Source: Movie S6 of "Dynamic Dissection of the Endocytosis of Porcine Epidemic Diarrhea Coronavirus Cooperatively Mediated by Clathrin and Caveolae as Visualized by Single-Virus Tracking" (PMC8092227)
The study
The authors label PEDV (strain CV777) with the lipophilic dye DiD in its envelope and follow individual particles in living Vero CCL81 cells (monkey kidney) to examine uptake, endosomal transport and membrane fusion.

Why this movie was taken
It belongs to the viral fusion part. Cells coexpress Rab5-EGFP (green, early endosomes) and Rab7-mCherry (white, late endosomes); DiD-labelled PEDV is red. DiD packed densely in the envelope is self-quenched; if the envelope fuses with a cell membrane, the dye spreads and its fluorescence rises. Virus was bound at 4°C for 30 min, then imaged at 37°C by fluorescence microscopy. Panels a, b and c are three separate examples, side by side. Frames were probably deconvolved and denoised, as stated for Movie S1. No clock or scale bar is visible in the frames supplied; frame interval not given.

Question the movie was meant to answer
In each panel, does the red virus signal change in brightness, when, and which marker, if any, is at the virus then?

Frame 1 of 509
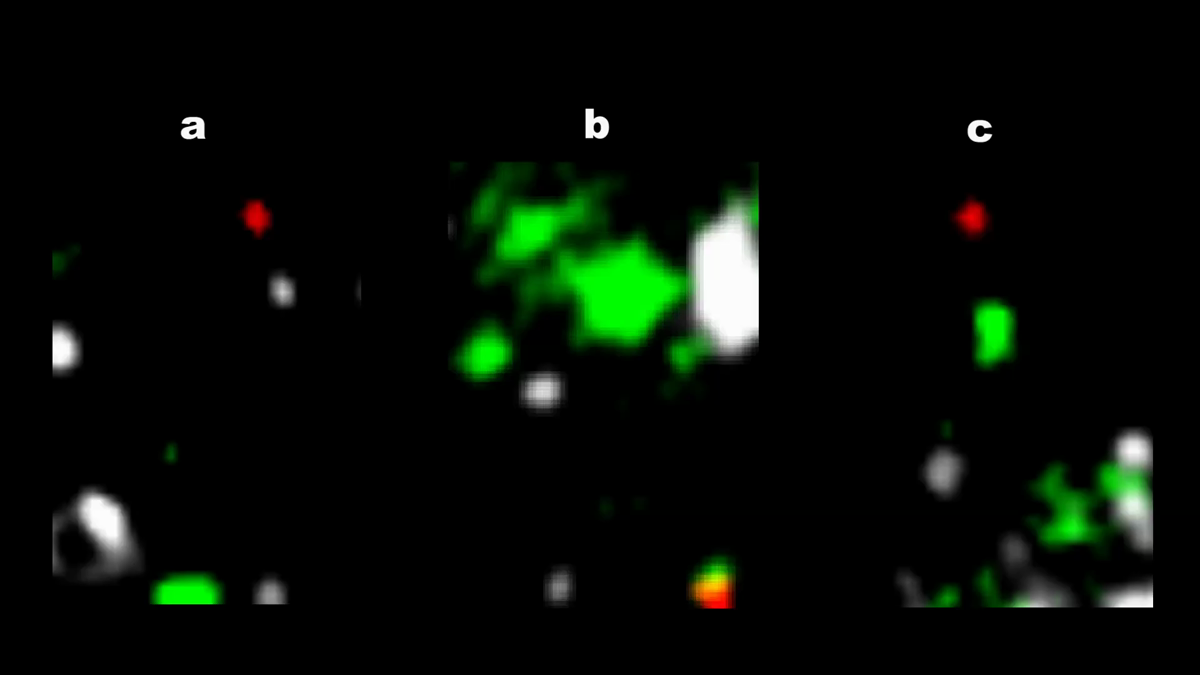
Each panel follows one coronavirus particle in a living Vero cell, where entry requires the viral envelope to merge with a host membrane and release the RNA genome into the cytosol. The spike protein drives that merger. In coronaviruses generally, it is triggered by receptor binding and protease cleavage, which can happen at the cell surface or inside acidifying endosomes. An internalised particle normally reaches Rab5 early endosomes, which mature as Rab7 replaces Rab5. The two Rabs therefore report which compartment holds the virus, while DiD, quenched in the crowded envelope, should brighten when it spreads into a host membrane. A change in focus could also alter its brightness, so timing and location both matter.

In panels a and c, the virus is a small, fairly dim DiD spot with neither Rab beside it, so it is probably still at the plasma membrane or in a carrier that has not acquired Rab5. In panel b, DiD already partly overlaps a Rab5 structure, which suggests the virus is in or against an early endosome, though one frame cannot separate the two. Both endosome classes are present in every cell, and one Rab7 compartment in panel a shows a membrane rim around an unlabelled lumen. A single frame cannot show dequenching, so these intensities are only the baseline.

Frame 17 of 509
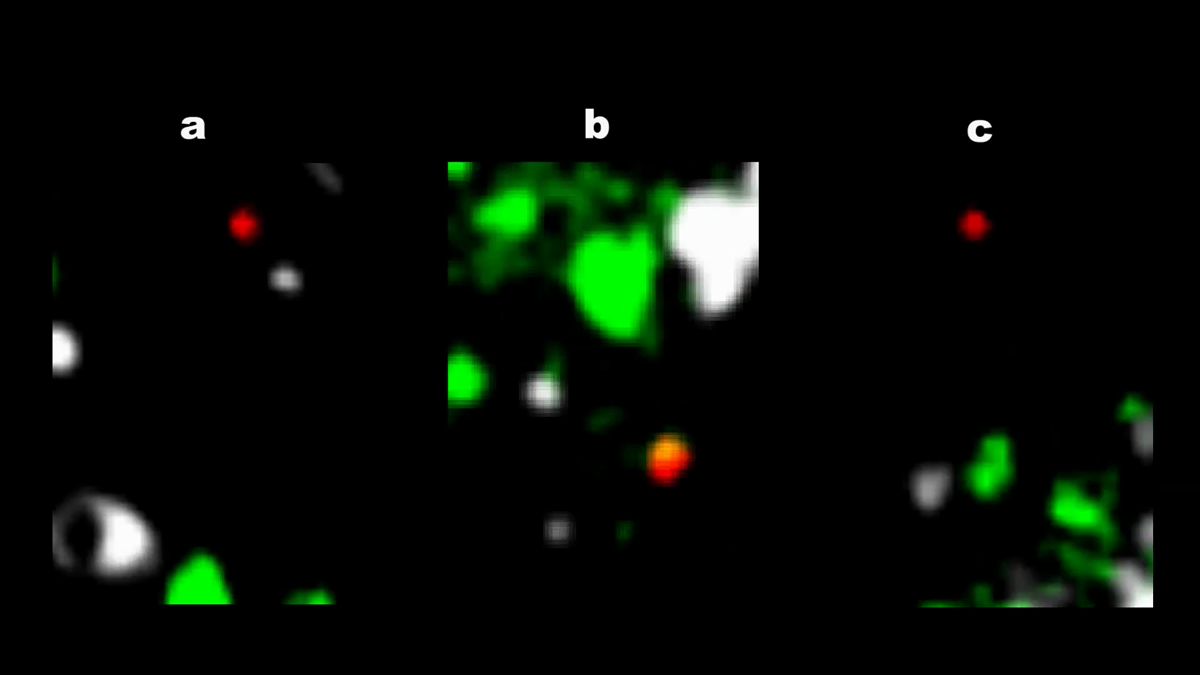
In panel b, the cell is carrying the virus in a Rab5-positive early endosome. DiD and Rab5 travel together from the edge of the view toward the cluster of large endosomes, quickly at first and then more slowly. This shared movement makes a chance overlap unlikely and strengthens the earlier reading that the particle is in, or firmly attached to, an early endosome. A microtubule motor, perhaps dynein, probably pulls the carrier. Its Rab5 signal is strongest early in the run and weaker by the end, but Rab7 has not joined it, so this could be a shift in focus and does not yet show maturation.

In panels a and c, the particles barely move and recruit neither Rab. The Rab5 endosome that lay near the particle in c leaves without collecting it. DiD intensity only flickers, with no sustained rise in any panel, so there is no sign of envelope fusion yet.

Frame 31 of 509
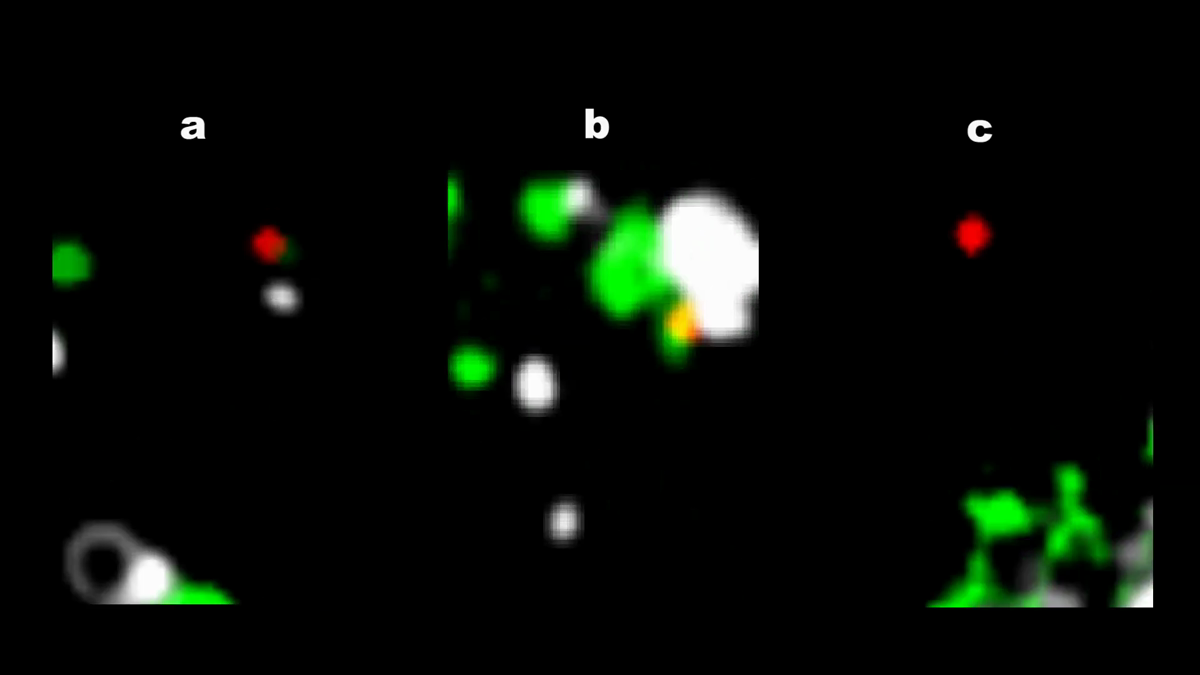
In panel b, the cell brings the virus-carrying early endosome to where a large Rab5 endosome and a large Rab7 compartment now touch. The carrier first backs away from the cluster, then reverses and covers most of the distance late in the interval. Such back-and-forth runs probably reflect opposing microtubule motors. Rab5 overlaps DiD strongly, then weakly, then strongly again, so the fading I noted earlier was fluctuation and not a step toward maturation. DiD now abuts the Rab7 compartment while still overlapping Rab5. That places the virus at a possible early-to-late handover site, but contact alone does not show transfer or Rab conversion.

In panel a, a faint Rab5 patch appears beside the slowly drifting virus, perhaps a first encounter with an early endosome, while the nearby Rab7 vesicle stays separate. In panel c, the particle remains Rab-free and looks slightly brighter, but too little to call dequenching. No panel yet shows convincing fusion.

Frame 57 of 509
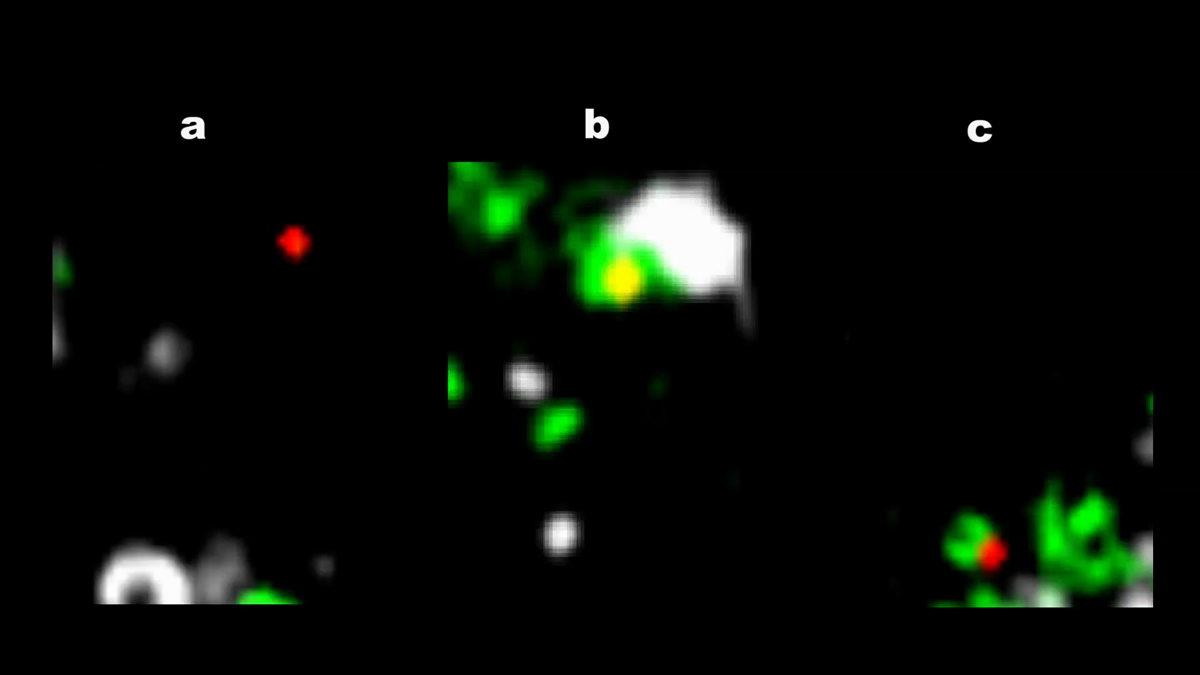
The cell now brings the virus in panel c to its early endosomes. After lingering, the particle makes a mostly inward run that is fastest late, ending against a ring-shaped Rab5 endosome. It carries neither Rab on the way, so it probably rides in an endocytic vesicle that has not acquired Rab5, pulled by a motor along microtubules. The DiD sits at the endosome's edge, so this is docking or early delivery, not yet proof of entry.

In panel b, the virus-carrying endosome appears to have merged with the larger Rab5 endosome. DiD now lies well inside a single Rab5 domain, which stays pressed against the Rab7 compartment as both change shape. Rab5 endosomes commonly fuse this way. The virus has not crossed into the Rab7 compartment.

In panel a, a Rab7 vesicle touches the particle and leaves, and the faint Rab5 signal does not last, so neither contact captured it. DiD dims and recovers in a and c, and no panel shows a convincing sustained rise, so fusion remains unproven.

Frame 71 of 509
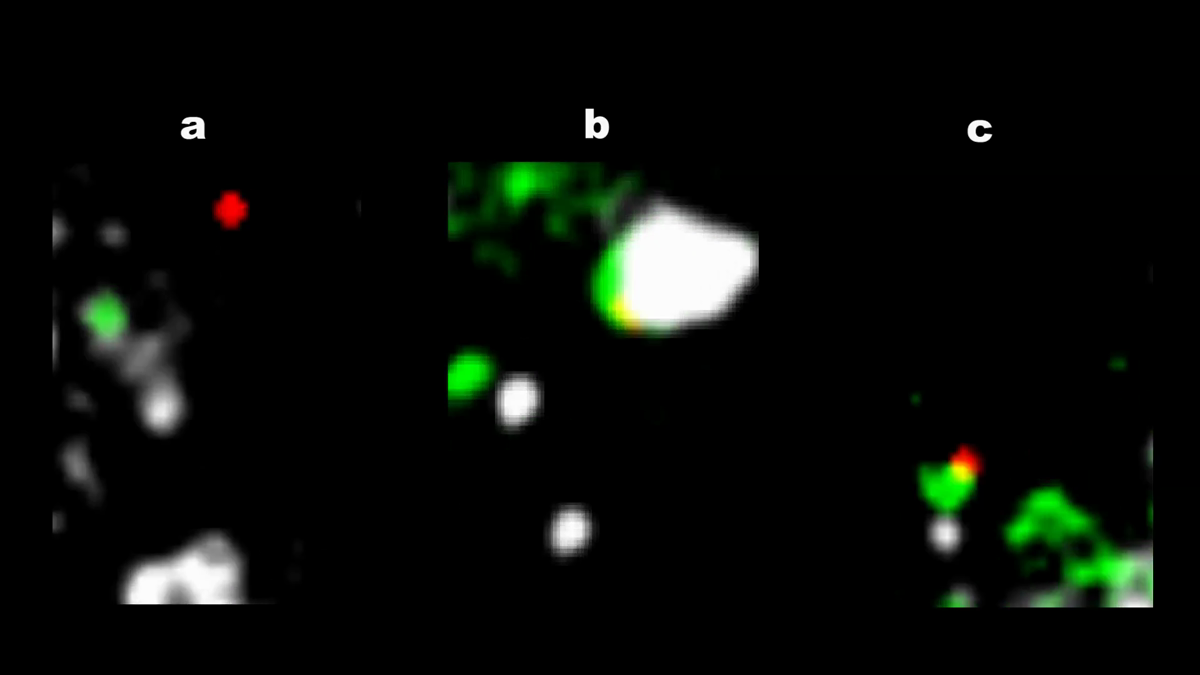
In panel b, the boundary between the early and late endosome changes around the virus. At first the Rab5 domain holds the DiD particle while the Rab7 compartment shifts against it. Late in the interval the Rab7 compartment becomes rounder and fuller, leaving Rab5 as a thin crescent with DiD at the border. This could be Rab conversion or merging of the two endosomes, but also one compartment sliding over the other. The bright Rab7 signal may hide part of the DiD and Rab5, so the smaller virus spot is not evidence of dye loss.

In panel c, the particle moves back outward with its Rab5 endosome, which fades and then recovers. Their shared path strengthens the case for attachment or delivery, and DiD now partly overlaps Rab5. A Rab7 vesicle comes to lie on the endosome's far side, away from the virus.

In panel a, the virus drifts without either Rab. Its DiD dims briefly and recovers; no panel shows sustained dequenching.

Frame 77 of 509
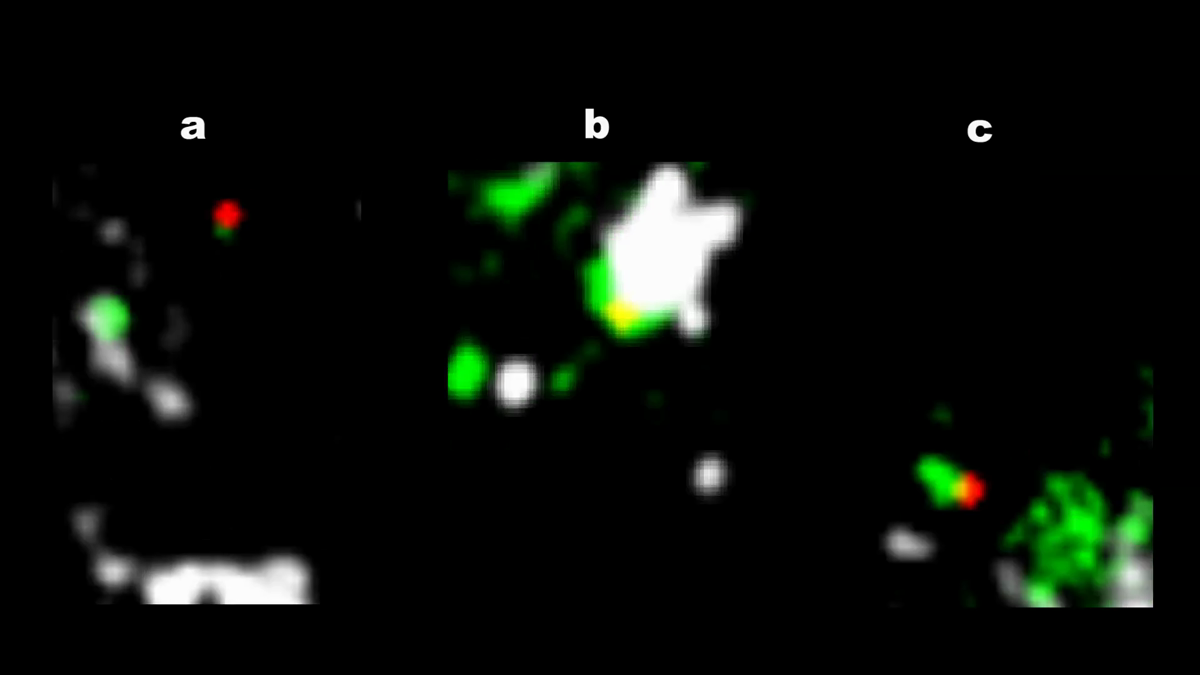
In panel b, the early endosome still holds the virus beside the late compartment. The Rab7 compartment has changed from a full, rounded body to a lobed one with blunt extensions, perhaps pulled out by motors or made of several clustered vesicles, and a small Rab7 vesicle or bud lies at its base. The Rab5 crescent persists and reaches further beneath it, with DiD clearly overlapping Rab5. This weakens Rab conversion as the explanation for the earlier thinning and favours two domains shifting over each other. DiD's recovered visibility also fits unmasking better than dequenching.

In panel c, the virus and its Rab5 endosome change orientation but stay joined, as expected if the particle is tethered to or held at one edge of the endosome. The Rab7 vesicle separates from them, so that contact led to no visible transfer.

In panel a, a faint Rab5 patch again touches the virus, possibly a new early-endosome contact. DiD shows no clear rise in any panel.

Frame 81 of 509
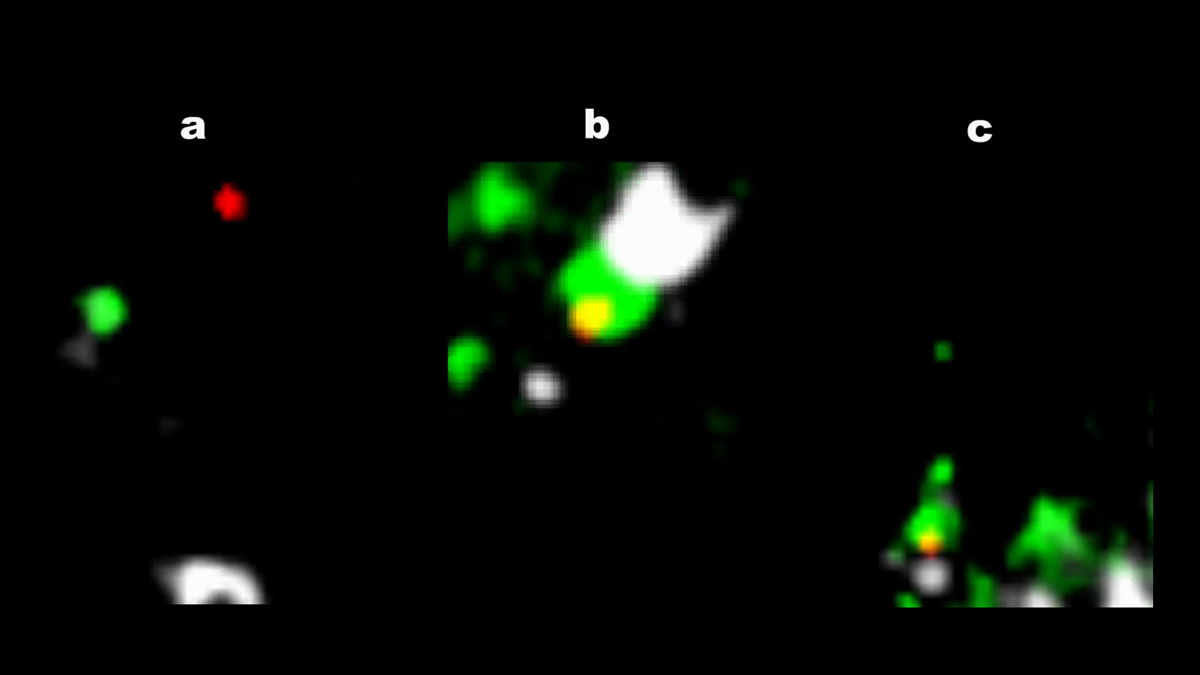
In panel b, the early endosome proves to be a separate compartment that still holds the virus. As the Rab7 body draws back, the Rab5 crescent opens into a full, rounded domain, with DiD at the side facing away from Rab7. This argues strongly against Rab conversion or full merging in the earlier frames; the late compartment was probably overlapping or pressing on the endosome. DiD returns to the area and brightness it had before Rab7 covered it, so its larger appearance here is unmasking and not dequenching.

In panel c, the virus and its Rab5 endosome shift inward together and reorient, so DiD now lies between Rab5 and a Rab7 vesicle. This renewed late-endosome contact could precede handover, but DiD still overlaps Rab5 and looks smaller, not brighter.

In panel a, the Rab5 patch has gone, another contact without capture, and DiD is essentially unchanged.

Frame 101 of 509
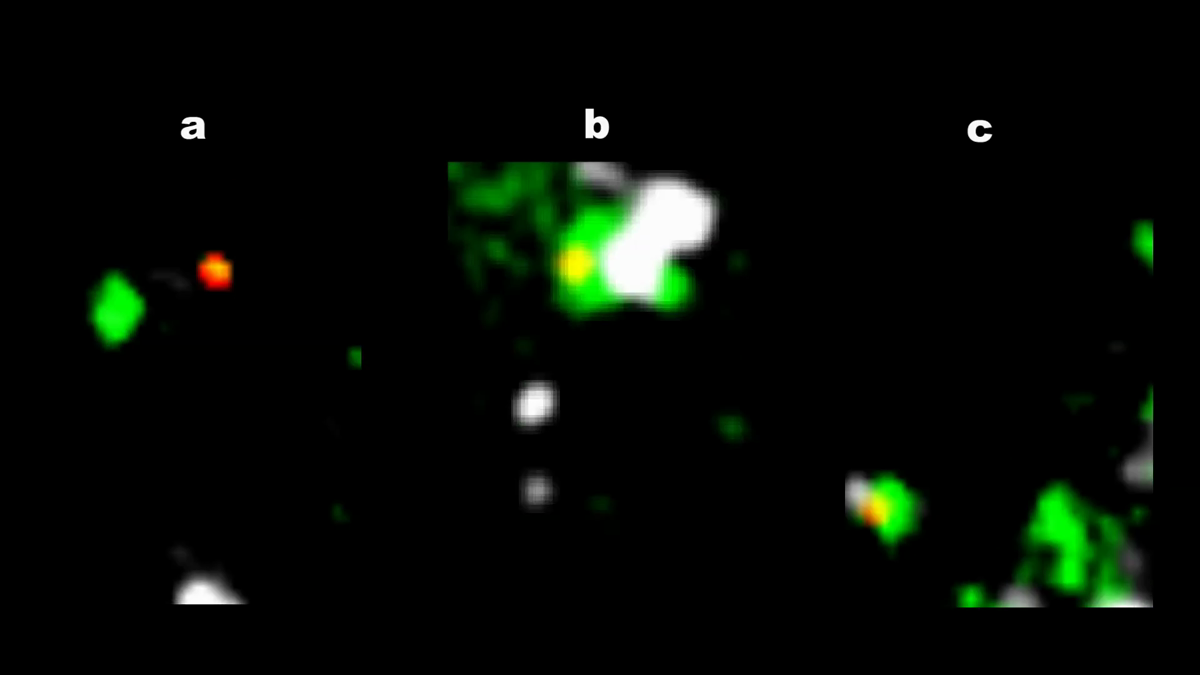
The cell now appears to bring the virus in panel a into a Rab5-positive carrier. A small Rab5 patch touches the particle early. After its fastest shift, toward a larger Rab5 endosome, Rab5 overlaps the DiD spot and is still there at the end. Unlike the earlier side contacts, this signal sits on the particle and moves with it, so it probably marks Rab5 recruitment or fusion with a small early endosome. The larger endosome remains separate.

In panel b, the Rab7 compartment nearly covers the Rab5 domain and its virus, then narrows to reveal Rab5 on both sides, with DiD still in Rab5. This again favours overlap or docking over conversion. DiD shrinks as Rab7 covers it and recovers as Rab7 narrows, as masking would produce.

In panel c, the virus and its Rab5 endosome travel outward, then back. The Rab5 extension disappears, and a Rab7 vesicle renews contact on the virus side without visible transfer. DiD in a ends somewhat brighter than before, too little to call dequenching, and no panel shows a sustained rise.

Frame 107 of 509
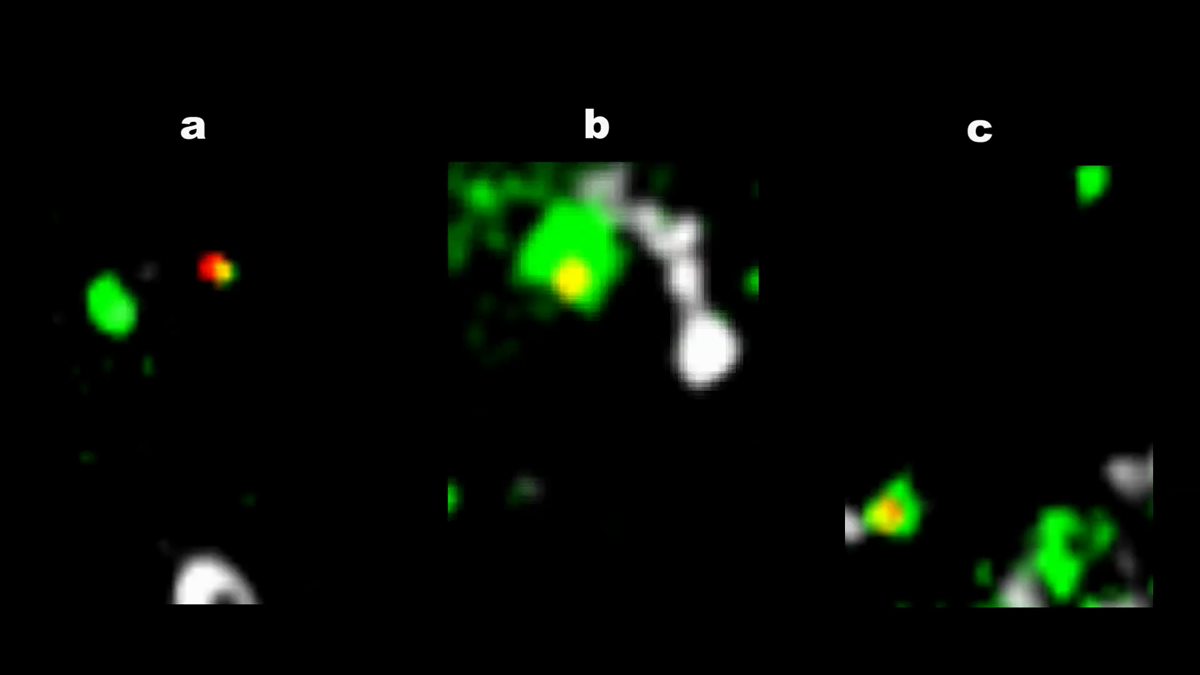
In panel b, the cell pulls most of the late endosome away from the early endosome, and the virus stays behind in Rab5. The compact Rab7 body becomes a beaded strand ending in a round bulb, still touching the Rab5 domain at its far end. Motors probably stretched a tubule or drew out a chain of linked vesicles; Rab7 is known to recruit both dynein and kinesin through adaptors (PMC6331085). The Rab5 domain is full again with DiD inside it, so this long contact was docking or overlap and brought no visible virus transfer. The whole rearrangement falls between two successive images, so its intermediate steps were not caught.

In panel c, DiD now lies more centrally in its Rab5 endosome as the Rab7 vesicle pulls slightly away, which favours delivery into the endosome over edge tethering. In panel a, Rab5 has shifted to one side of the particle, so my earlier reading of a Rab5-positive carrier is less certain. DiD shows no clear rise in any panel.

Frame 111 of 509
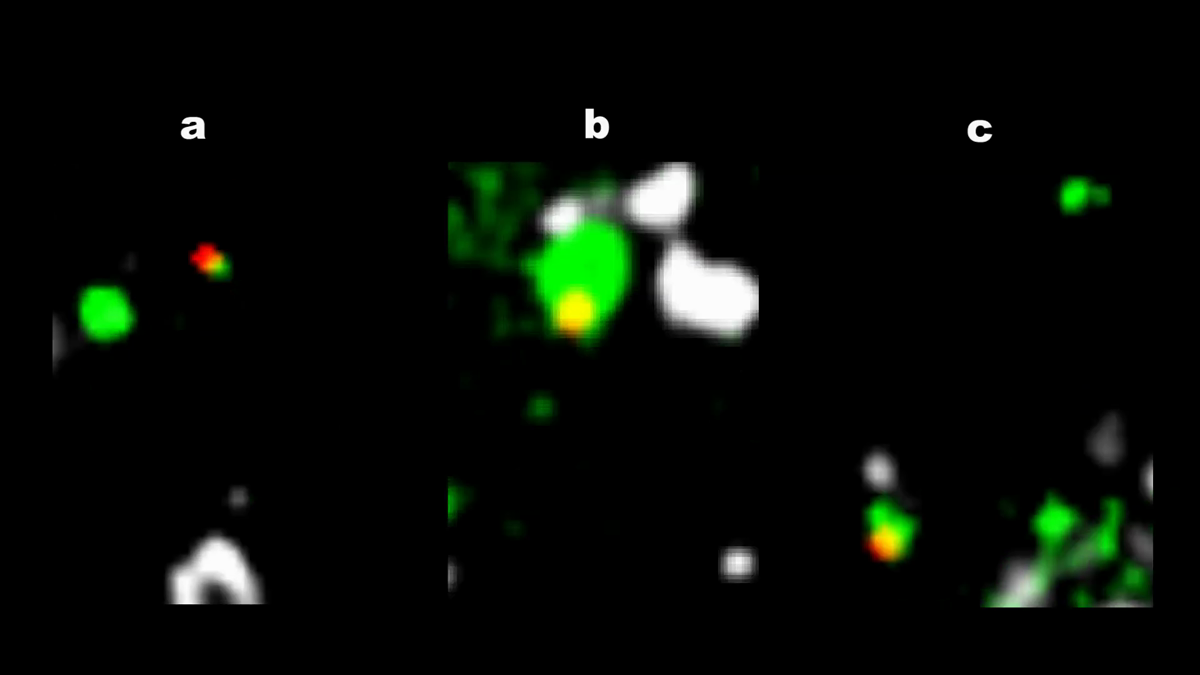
In panel b, the late endosome strand gathers into a few thick bodies while the virus stays in its early endosome. Two large Rab7 bodies remain joined by a narrow neck, and a smaller one sits against the far end of the Rab5 domain, linked only by faint signal. A stretched tubule may have recoiled and begun to divide, or linked vesicles may have regrouped; the neck does not show whether fission is complete. The Rab5 domain becomes smoother and more elongated, with DiD at the end away from the nearest Rab7 body, so this contact again brings no visible transfer.

In panel c, DiD moves back to one edge of its Rab5 endosome, opposite the Rab7 vesicle. The central position I took as favouring delivery was therefore transient, and edge tethering is possible again. In panel a, the small Rab5 patch shifts with the virus but stays to one side, suggesting attachment more than enclosure. DiD shows no sustained rise in any panel.

